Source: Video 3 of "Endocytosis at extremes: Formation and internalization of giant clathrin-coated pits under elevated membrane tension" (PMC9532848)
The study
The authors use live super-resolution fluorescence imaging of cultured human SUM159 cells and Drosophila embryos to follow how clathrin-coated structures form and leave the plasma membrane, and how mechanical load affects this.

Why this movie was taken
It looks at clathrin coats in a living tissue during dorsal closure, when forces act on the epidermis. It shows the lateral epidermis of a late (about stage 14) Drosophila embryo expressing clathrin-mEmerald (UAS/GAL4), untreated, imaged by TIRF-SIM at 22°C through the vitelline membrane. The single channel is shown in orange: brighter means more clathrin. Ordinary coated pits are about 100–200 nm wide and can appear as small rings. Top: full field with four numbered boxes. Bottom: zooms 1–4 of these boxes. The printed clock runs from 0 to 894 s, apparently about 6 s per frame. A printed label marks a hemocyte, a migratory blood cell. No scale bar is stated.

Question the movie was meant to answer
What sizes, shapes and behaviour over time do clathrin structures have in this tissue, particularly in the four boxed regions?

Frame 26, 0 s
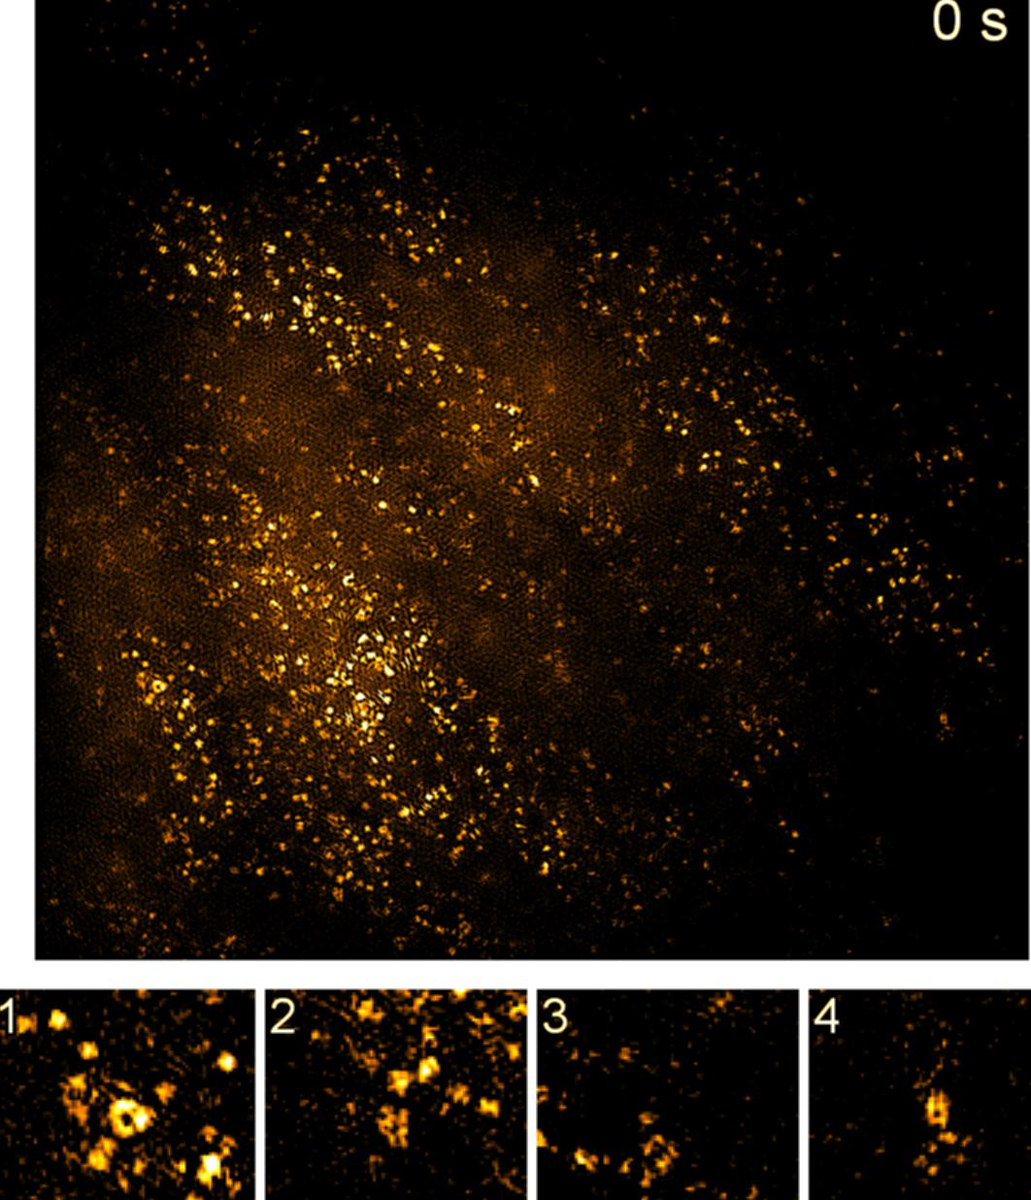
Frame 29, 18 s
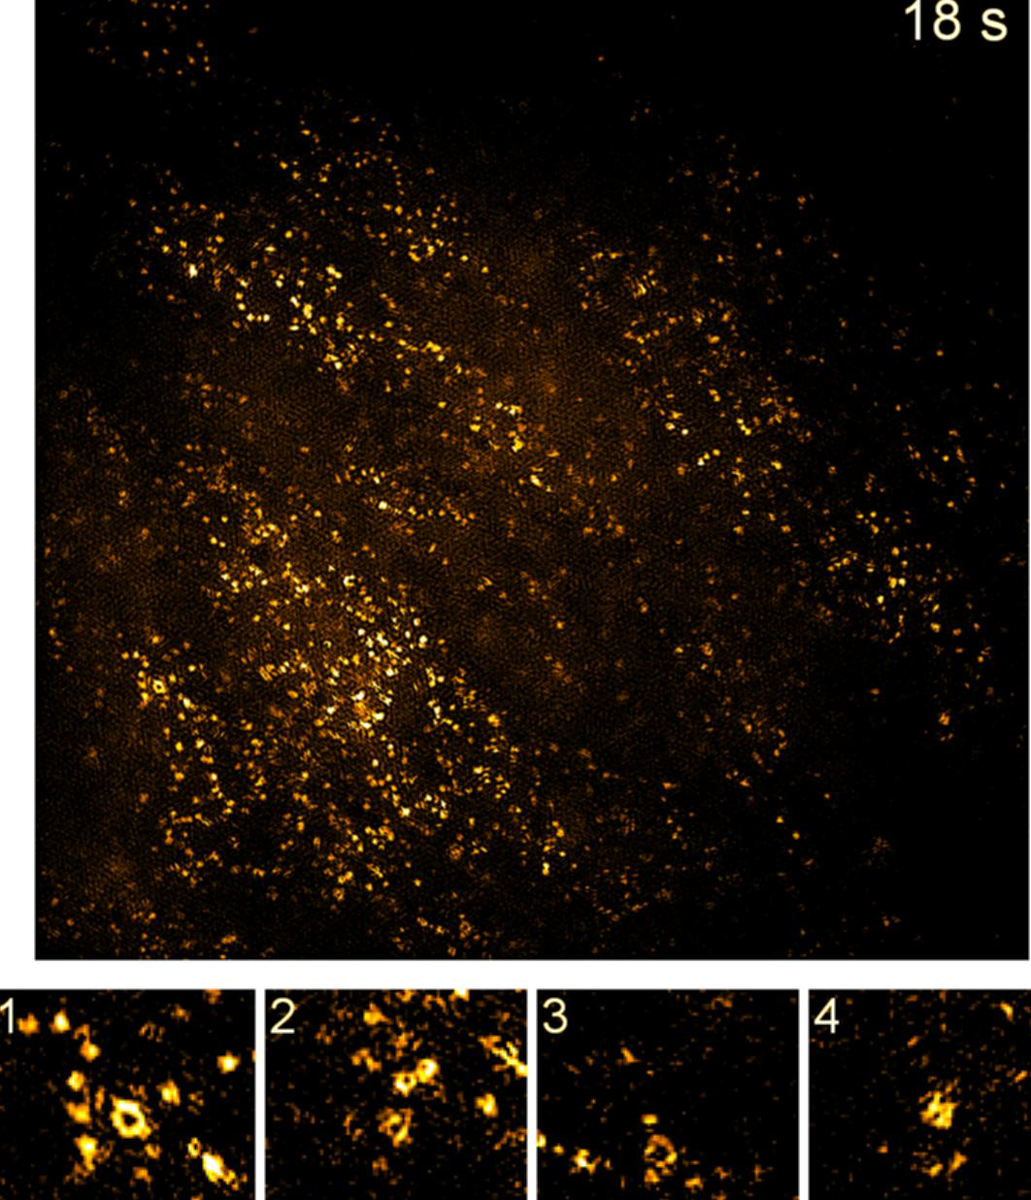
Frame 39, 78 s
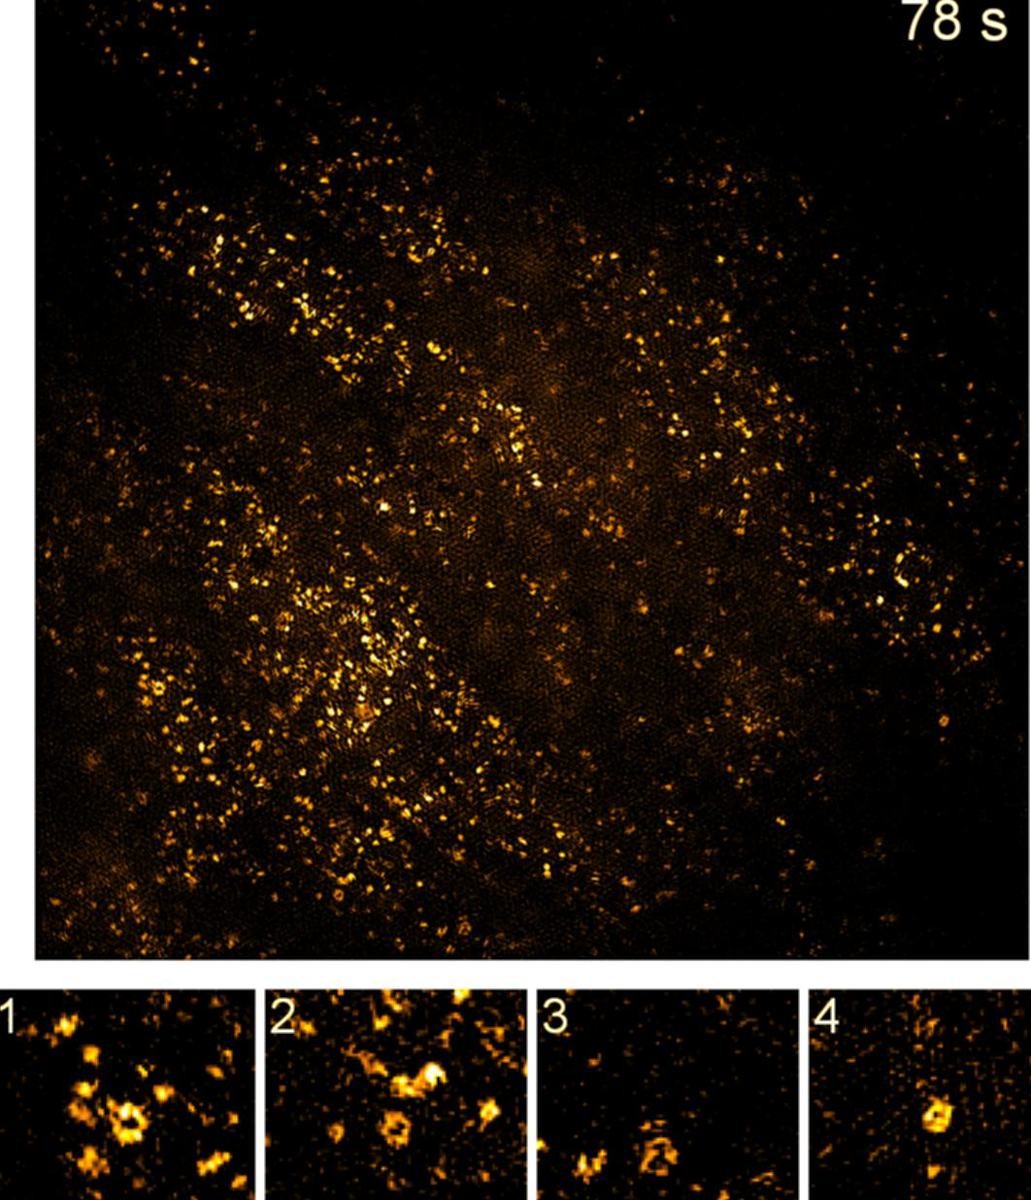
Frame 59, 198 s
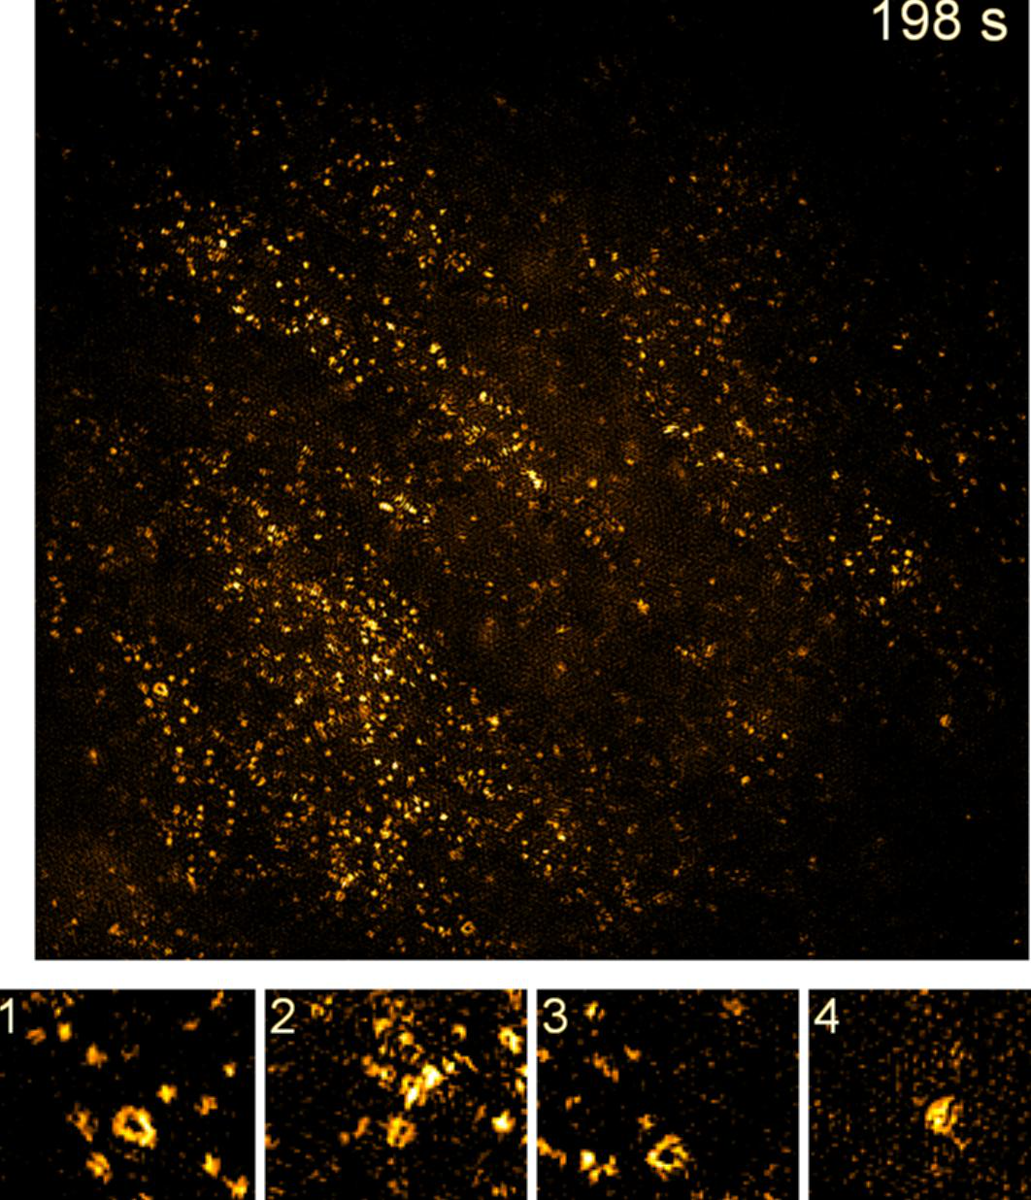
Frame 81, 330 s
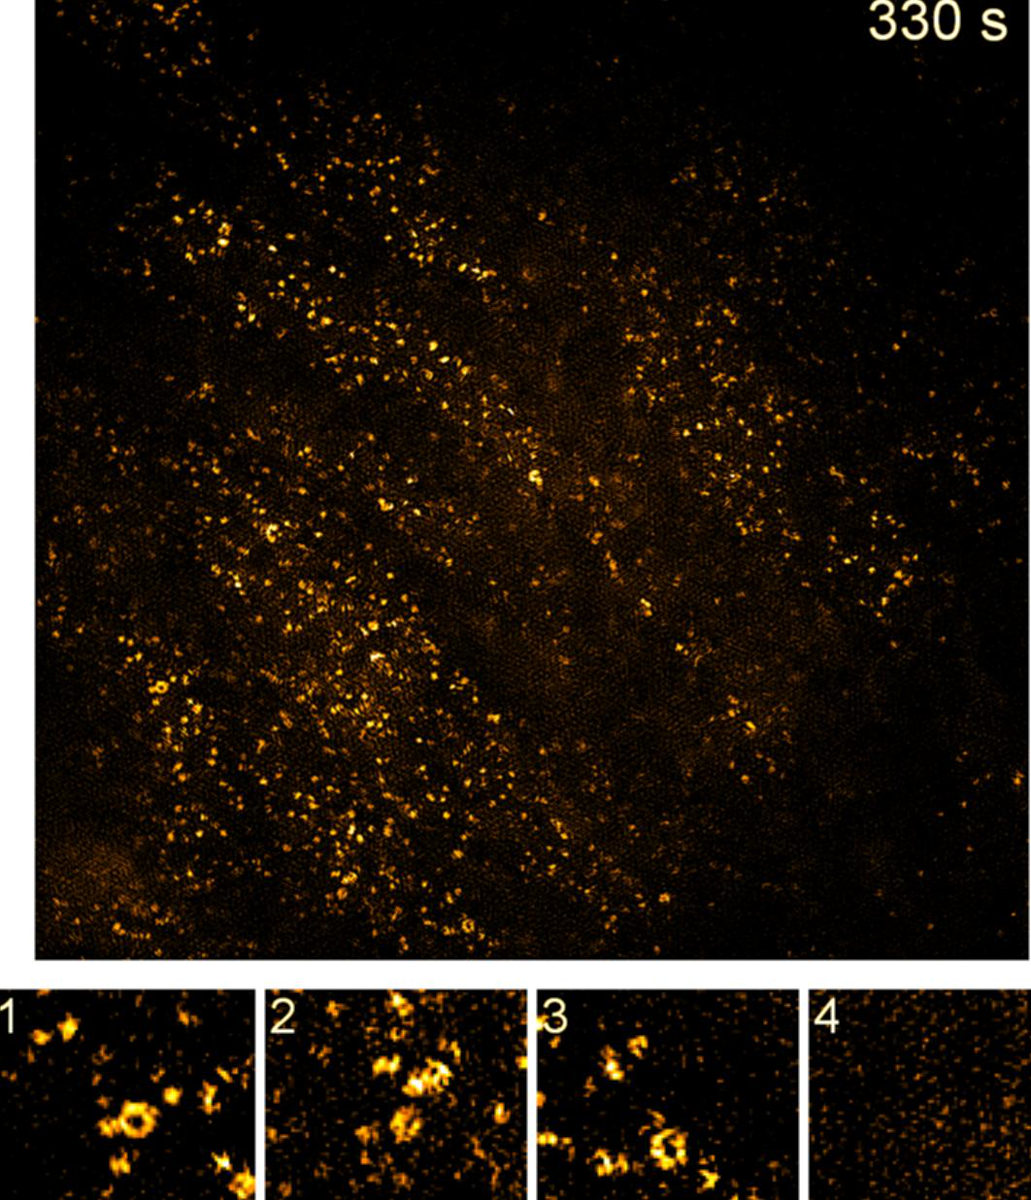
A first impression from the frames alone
One large clathrin ring keeps its site, width and open centre for nearly 15 minutes while small coats beside it turn over. Seen: zoom 3 shows a dim assembly at 0 s that becomes a clear ring. It strengthens by about 198 s and is still an open ring at 894 s, even as many other coats dim. Known: ordinary pits last about a minute. Inference: the structure seems limited in size and held at one site. A stalled wide dome, a ring-shaped lattice around a clathrin-free patch, or a coated endosome tethered at the cortex would all fit. Constant width with fluctuating rim brightness suggests subunits exchange within a fixed boundary. The boundary could be set by an adhesion, a cortical actin hole or a membrane protrusion, and not by the coat itself.

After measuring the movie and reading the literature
One giant clathrin ring stays intact 15 minutes
In the skin of a living fly embryo, one of four boxed large rings of the coat protein clathrin stayed in place at nearly the same width for the whole 15-minute movie, while another broke up, another narrowed and the fourth was lost from view; the paper already names these rings giant coated pits and calls them long-lived.

What this movie cannot test comes first. With one clathrin channel and no depth information, it cannot show whether the ring is a curved pit or a flat annulus, whether tension made it, whether its subunits exchange, or what holds it. 

What is seen is real. Of four boxed large rings in one embryo, one (ring 3) stays an open ring from 0 to 894 s. Its rim is brighter than its centre in 150 of 150 frames, with the caveat that the fit chose the centre. An independent contrast measure falls below the 99th percentile of random sites in 2 of 150 frames, and the ring never jumps more than 1.4 pixels, so loss and re-formation nearby is unlikely. Mean diameter stays within 22.6-24.5 zoom pixels, about 0.3 µm if Video 4's scale applies.

Several measurements go against a perfectly steady ring. It is ragged at first and the automated search misses it then. Its brightening coincides with rising neighbours and background. Late on its centre fills somewhat, it looks flattened, and it departs from tissue drift by 2.3 pixels. Nor are small coats all brief: a third of brighter sites are still occupied at 240 s and 4% at 870 s, after correction for chance.

Other rings set the context. Ring 1 keeps its width for about ten minutes, with later failed fits, and ends in pieces; ring 2 narrows by nearly a third. Both changes occur as the field dims and were not separated from focus loss. Ring 4 is lost early, by eye, in line with the legend's hemocyte. In Video 4, two of two rings hold width and then fragment. Constant width therefore does not point to an outside boundary. Rim fluctuations exceed a background control and are weakly correlated, but the control omits shot noise and pattern error.

The best explanation is the authors' own class, a giant coated pit that did not exit during the recording. The paper boxes this ring as one, says such pits live longer, and says only a subset split in embryos. Its Fig. 4 gives stills and diameters, not time traces. Stalling is described only in cholesterol-depleted cells. Clathrin that persists over 20 min is known in neurons. What is left as new is one measured trace, from one ring in one embryo, with both ends of its life outside the movie. Axially resolved imaging with AP2, actin and membrane markers, plus bleaching, would decide between pit and annulus.

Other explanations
Flat ring-shaped lattice around an adhesion, protrusion or actin hole: about 15%. For: long life, fixed width, open centre. Against: only indirect, from fragmentation of the 2 Video 4 rings. Not excluded.
Clathrin-coated endosome held at the cortex: about 8%. For: size. Against: stays sharp for 15 min and moves mostly with the tissue.
Small pits re-forming around one site: about 5%. For: rim brightness fluctuates and the early ring is ragged. Against: ring contrast lost in at most 2/150 frames, similar radius throughout.
SIM artefact or focus effect making the ring: about 2%. For: honeycomb pattern is present and local background rises. Against: it persists while moving with the tissue.
Other: about 5%.
Subunit exchange within a fixed boundary (the first reader's idea) is neither shown nor excluded. Rim modes exceed an additive-background control (rms 0.05-0.07 vs about 0.01); most correlations are 0.06-0.37 over 6-24 s, mode 3 stays at 0.28 to 48 s, and sector correlation is gone by 60 s. The control lacks shot noise, tilt and SIM pattern error. Constant width does not imply an outside boundary, since 2 of 2 Video 4 rings also hold width before fragmenting.

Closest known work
Nearest: PMC9532848 (opened): same ring, named as a GCP, class described as long-lived; left as new is only the measured 894 s trace of one ring and its comparison with its neighbours.
PMC8813055 (opened in passages): clathrin at neuronal endocytic zones persists over 20 min with slow FRAP recovery; about 15% of shaft structures exceed 17.5 min. Same: stable site-held clathrin. Differs: neurons, not a tissue ring of tracked width.
PMC5511353 (opened in passages): long-lived flat plaques, cultured cells.
PMC13341464 (opened in passages): clathrin kinetics in amnioserosa versus lateral epidermis; no GCP lifetime in the passages read.
PMC2731173 (search abstract only): pits versus plaques. PMC10225744 (search abstract only): long-lasting flat lattices at reticular adhesions.

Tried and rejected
Splice or repeated frames: only the title is repeated. Drift as cause: rejected, ring mostly follows tissue. Small-coat lifetimes by linking (median 30 s, but 174 tracks of at least 600 s): linking can chain or break tracks, so chance-corrected occupancy was used. Automated ring search found rings 1 and 3, missed ring 2 and missed ring 3 in its first window; it also hit the printed hemocyte label (581,380 and 581,505), so it gives no count or uniqueness. Exchange from rim fluctuations: not established. Not run: ring fit on random spots, focus control for rings 1 and 2, matching ring 3 to Fig. 4E.

